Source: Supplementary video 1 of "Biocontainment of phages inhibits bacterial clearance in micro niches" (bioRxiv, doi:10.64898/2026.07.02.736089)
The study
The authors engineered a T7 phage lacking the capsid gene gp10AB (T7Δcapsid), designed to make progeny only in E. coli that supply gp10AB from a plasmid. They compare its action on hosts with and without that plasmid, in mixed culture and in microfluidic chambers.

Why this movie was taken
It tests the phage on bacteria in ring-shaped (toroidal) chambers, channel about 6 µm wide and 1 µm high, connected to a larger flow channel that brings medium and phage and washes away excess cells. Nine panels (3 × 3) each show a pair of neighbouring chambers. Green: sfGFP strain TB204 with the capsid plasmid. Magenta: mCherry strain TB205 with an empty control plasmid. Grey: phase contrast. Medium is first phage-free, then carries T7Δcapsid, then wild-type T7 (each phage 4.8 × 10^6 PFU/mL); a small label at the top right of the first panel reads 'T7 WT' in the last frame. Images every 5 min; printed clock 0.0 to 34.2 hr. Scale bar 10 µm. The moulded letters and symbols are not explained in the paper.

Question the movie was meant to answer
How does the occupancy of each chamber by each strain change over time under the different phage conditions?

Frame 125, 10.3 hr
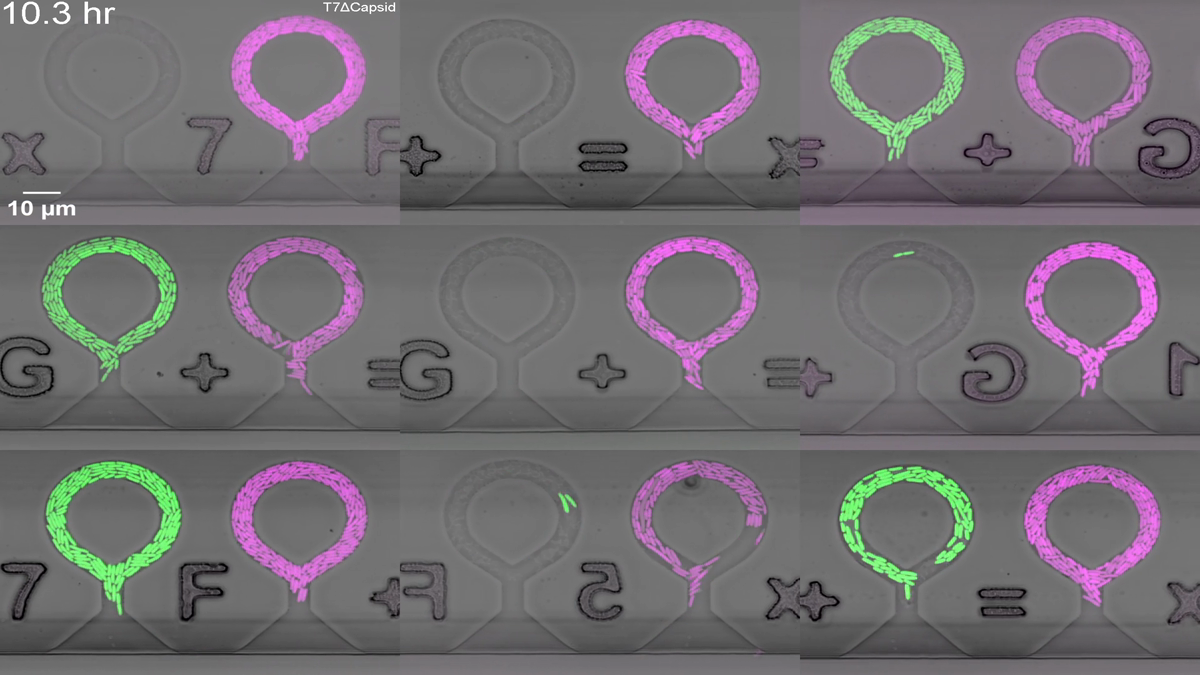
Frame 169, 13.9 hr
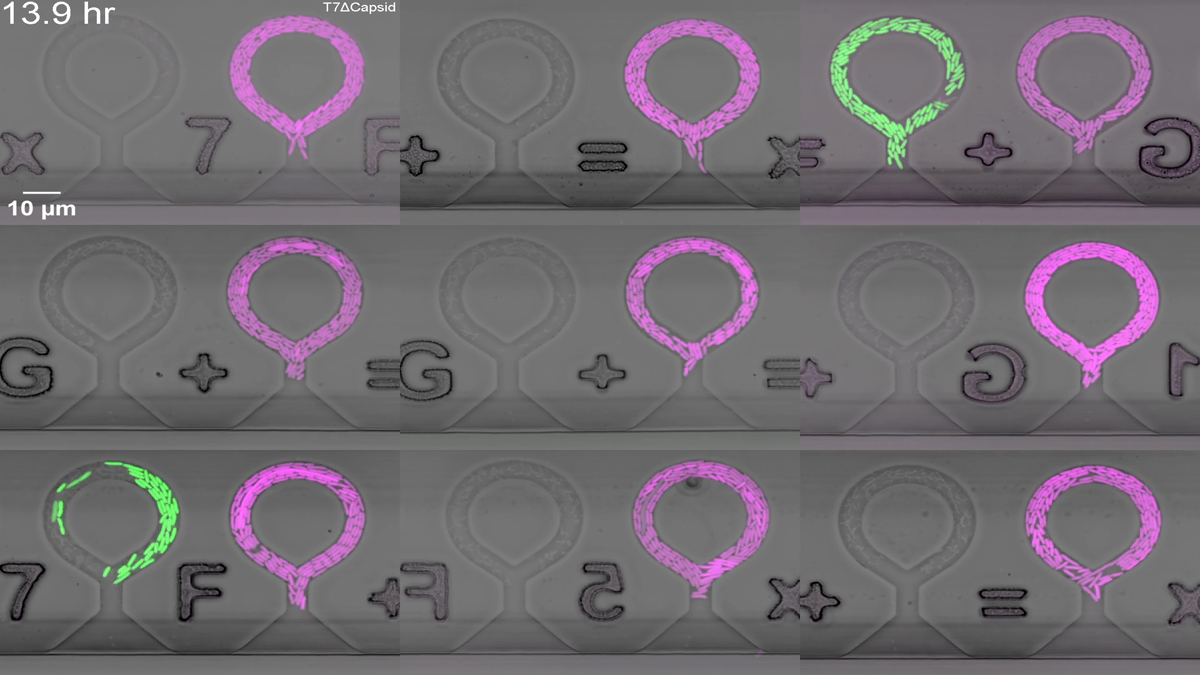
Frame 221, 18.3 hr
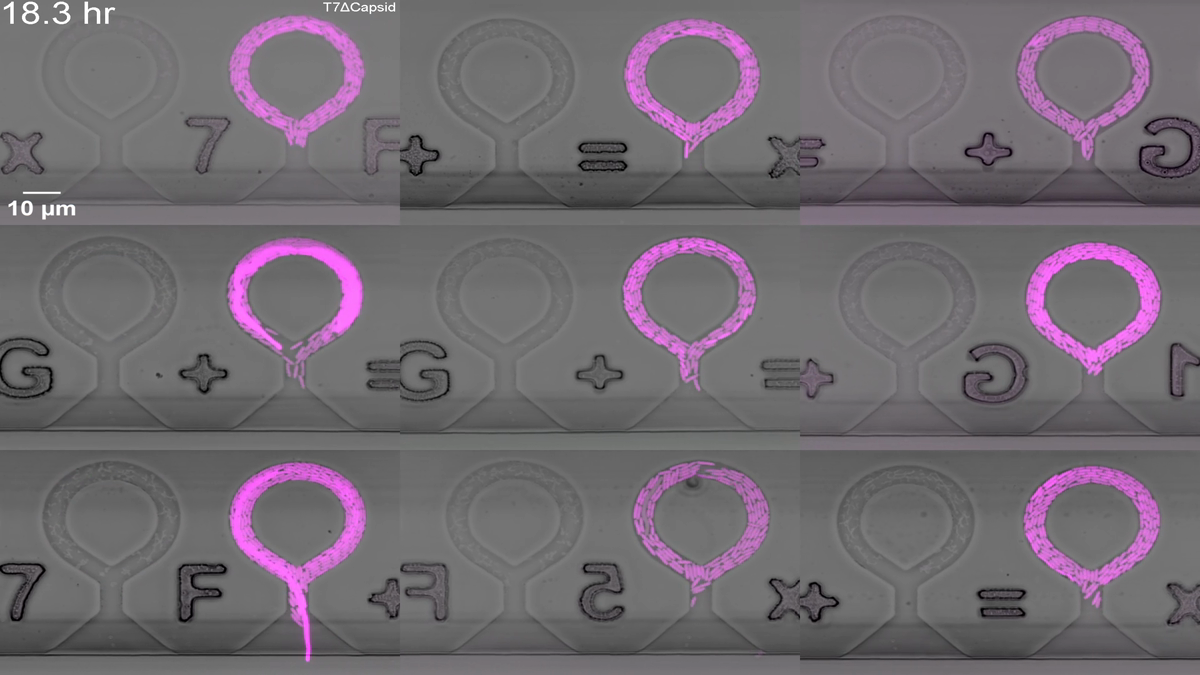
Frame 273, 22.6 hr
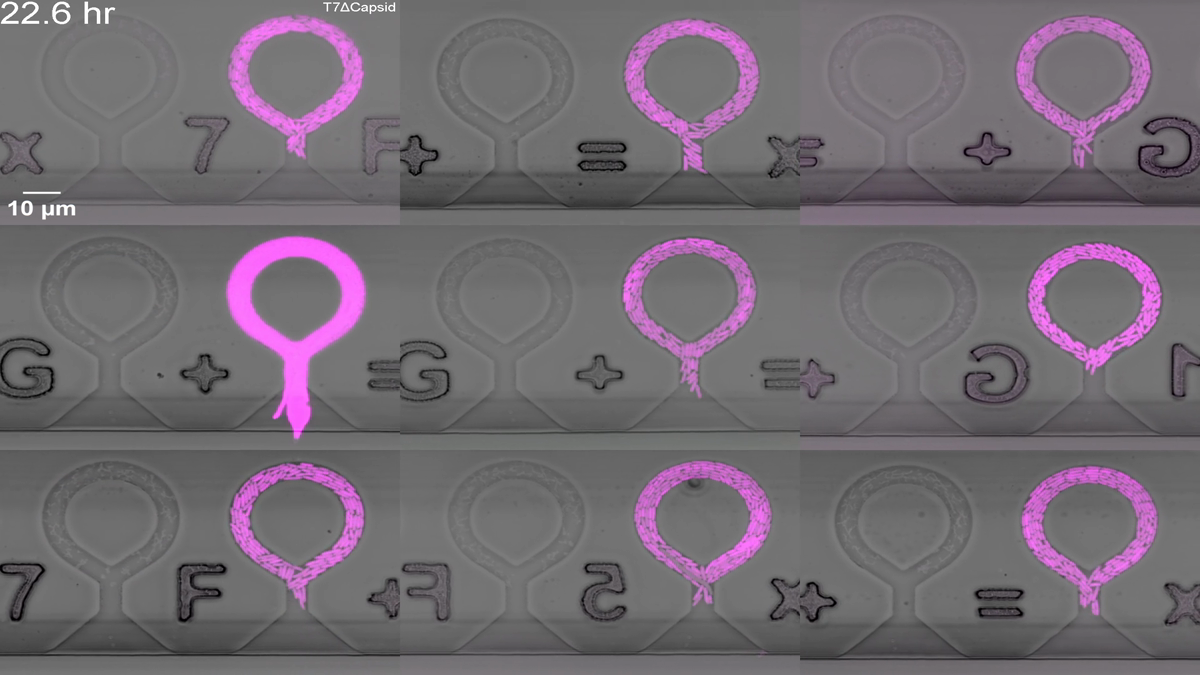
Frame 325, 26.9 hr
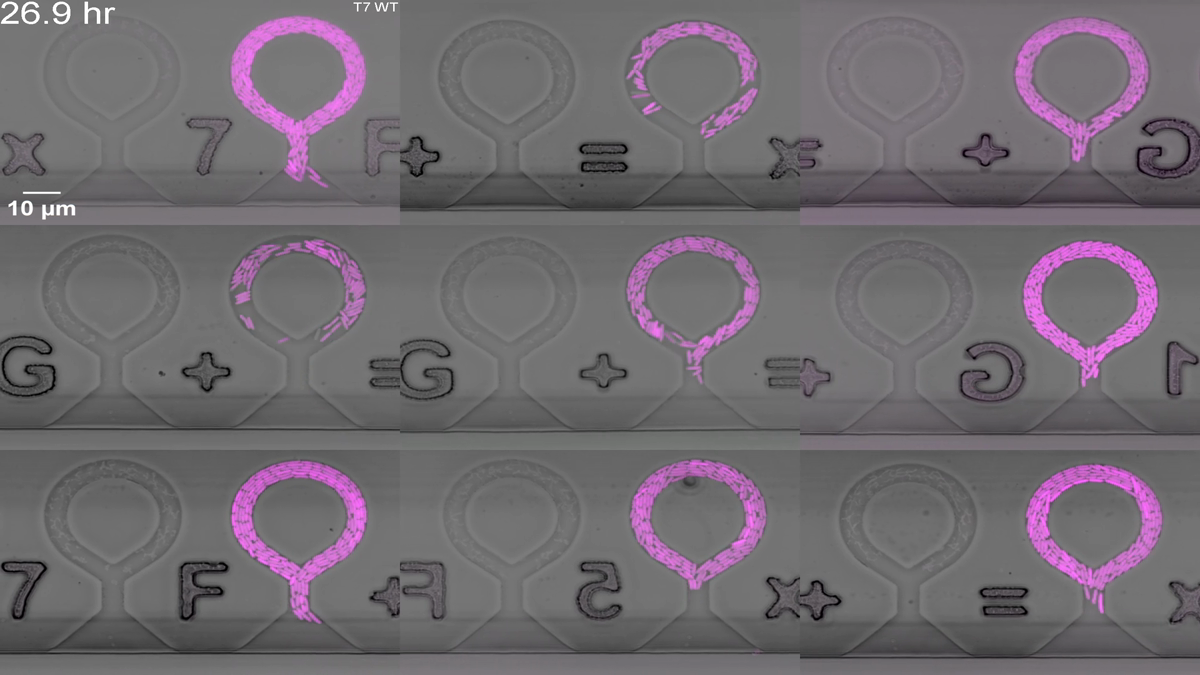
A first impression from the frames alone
A non-dividing lineage takes over a whole ring, then loses it again to short rods. Seen: one bright mCherry cell lengthens from about 14.6 hr, bright filament mass fills most of the ring by 18.3 hr and nearly all of it by 21-22.6 hr, bulging out of the neck. By 23.4 hr short rods again fill much of the ring, and it is ordinary by 25.4 hr. Known: filamentation usually reflects blocked division, for example through SOS, and normally costs fitness. Inference: a ring with one exit may reverse that cost, because a long cell wrapped around the loop cannot be expelled while short competitors are pushed out. This would be a geometric advantage that ends when the filament is extruded, breaks or dies. Filaments in other rings (sfGFP before phage, another mCherry ring near 18.3 hr) suggest that T7Δcapsid is not required.

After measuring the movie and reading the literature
Giant two-lobed bacterium crowds ring, then vanishes
In one of eighteen chambers, an E. coli cell (or a joined pair) grew for about nine hours into a giant that crowded its normal neighbours against the walls, then came out through the exit and disappeared, while short neighbours remained and refilled the ring.

First, what could not be tested: relative fitness, the cause of the swelling, and how much of the ring was truly filled at 257-276. This is one event in 1 of 18 rings.

In these rings short rods grow packed together and push the surplus through one neck into the flow. In the middle-left mCherry ring a giant appears, but not from the narrow bright rod first seen at the apex; that rod leaves by about 15.6 h. Just left of it, at 13.1-13.8 h, a two-lobed cell or sister pair forms. It spreads along both arms and widens, from about 1.1 to 3.2 µm in median width, so it is not a simple filament. Phase at frames 166-206 shows a smooth body without internal boundaries.

It did not clearly own the ring. Fluorescence says 100% bright at frame 272, but red is saturated. At 245-249 rods still line the left arm and apex, while the right arm looks smooth. Against complete filling, phase texture fades as red saturates, and rods fill the right arm at once when that limb goes at 277. The left limb trails in the flow, dims at 283 and is absent at 284, leaving an empty lane between two rows of rods. The rods are best read as residents, though this is inferred.

Retention needs no advantage of length: the giant began at the apex, where any lineage is retained, and grew (doubling roughly 0.6-0.7 h at first, a biased estimate). The only comparison is 1 giant (9-10 h) with 1 narrow rod (about 3 h). No descendants are visible, so no reversal of the fitness cost is shown. Swelling argues against SOS alone; the medium held 100 µg/mL ampicillin, a possible but untested cause.

Two other rings grew uniform filaments, one before phage. All 3 of 3 long bodies ended after reaching the flow; shear and phage killing cannot be separated. Rods looked brighter after release, but so did a control ring, and no shortening was resolved.

The paper does not mention the event but plots it: Fig. 4iii chamber 6 has a dark stripe at 17-23 h, and the 4ii mCherry trace peaks near 22.9 h. Removing this ring lowers the mean area at frame 272 by about 6%, though the median barely depends on it. The nearest paper opened, a model of expulsion in open channels (PMC10718426), covers position-dependent retention; what is left as new is one giant that held space and left its neighbours behind.

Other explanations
1. Geometric advantage of length (first reader): FOR, long residence and crowding of rods. AGAINST, apex start suffices, rods persist, no heirs. About 0.2 as a needed factor.
2. Glare or saturation: FOR, bright fraction reaches 1.0 although rods reappear within one frame (277). AGAINST as the whole cause, phase outlines the body from frame 166 to 206 and an empty lane is left at 284. 0.03 as the whole cause; accepted for much of the late 'whole ring' look.
3. Several filaments in a bundle: AGAINST, no internal boundaries in phase at 176-206. Late frames cannot be judged. Two sister giants joined at the apex kink: about 0.4, a sub-question of the best explanation.
4. T7Δcapsid caused it: AGAINST, a filament formed before phage in 1 ring, and this body grew for hours without lysing; that filament was of another type, so not strictly excluded. About 0.05.
5. T7Δcapsid killed the protruding limb: FOR, the left limb dims in one frame (283) and the sfGFP filament lost fluorescence at 87-90, 20-35 min after the phage label appears at 83. AGAINST, shear fits equally, this limb was in phage-bearing flow for about 1 h, and the sfGFP ring survived about 6 h more although lysis there should release progeny. About 0.35.
6. The giant broke up into the short rods: FOR, rods fill the right arm at once at 277 where phase had looked smooth. AGAINST, rods line both walls around an empty lane at 284 and were present in the left arm before. About 0.1.

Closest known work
Nearest opened: PMC10718426 (passages), a model of competition in open microchannels where growth expels cells at the ends. Same: position-dependent retention and expulsion by growth. Differs: unit cells in a line, no giant cell.
PMC10746221 (opened, passages): confined E. coli grow persistently under T7 through Rcs and capsule. Same: confinement and T7. Differs: colony persistence; no giant cell in the passages read.
PMC6884583 (opened, passages): beta-lactamase producers protect susceptible E. coli in biofilms under ampicillin. Same: shelter, relevant to the proposed cause. Differs: no single-cell shape.
Search listing only, not opened: PMC7576201 (width imposed by channels slows division), PMC4601790 (Min oscillation in flattened E. coli), PMC6463199 (giant E. coli protoplasts), PMC6274349 (filamentous E. coli in microfluidic flow), PMC9090333 (resistance-gene loss under antibiotic).
Left as new: one example of a spontaneous giant crowding a ring chamber and leaving its neighbours behind. Ten searches of openly licensed titles and abstracts found no match; several returned off-topic results.

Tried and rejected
Rod length before and after, in five rings (checks failed, 23, 35): 1-11 rods per frame, ring medians from about 1.3 to 3 µm, no shortening resolved; the apparent 1.5 µm at frames 277-279 is under glare. Rod brightening after release is also seen in one control ring (r2c3), so not claimed. Phase texture as a measure of occupancy fails once red saturates, so it cannot show the late filling. Top-centre brightening at 8.6 h: ordinary rods. Bright mCherry in the middle-right ring and bright sfGFP in other rings (traces) were not enlarged. Rod growth rate and flow speed were not measured, so relative fitness cannot be given. Late panel-wide magenta flashes cover whole panels, including empty rings, and were not scored as cells.

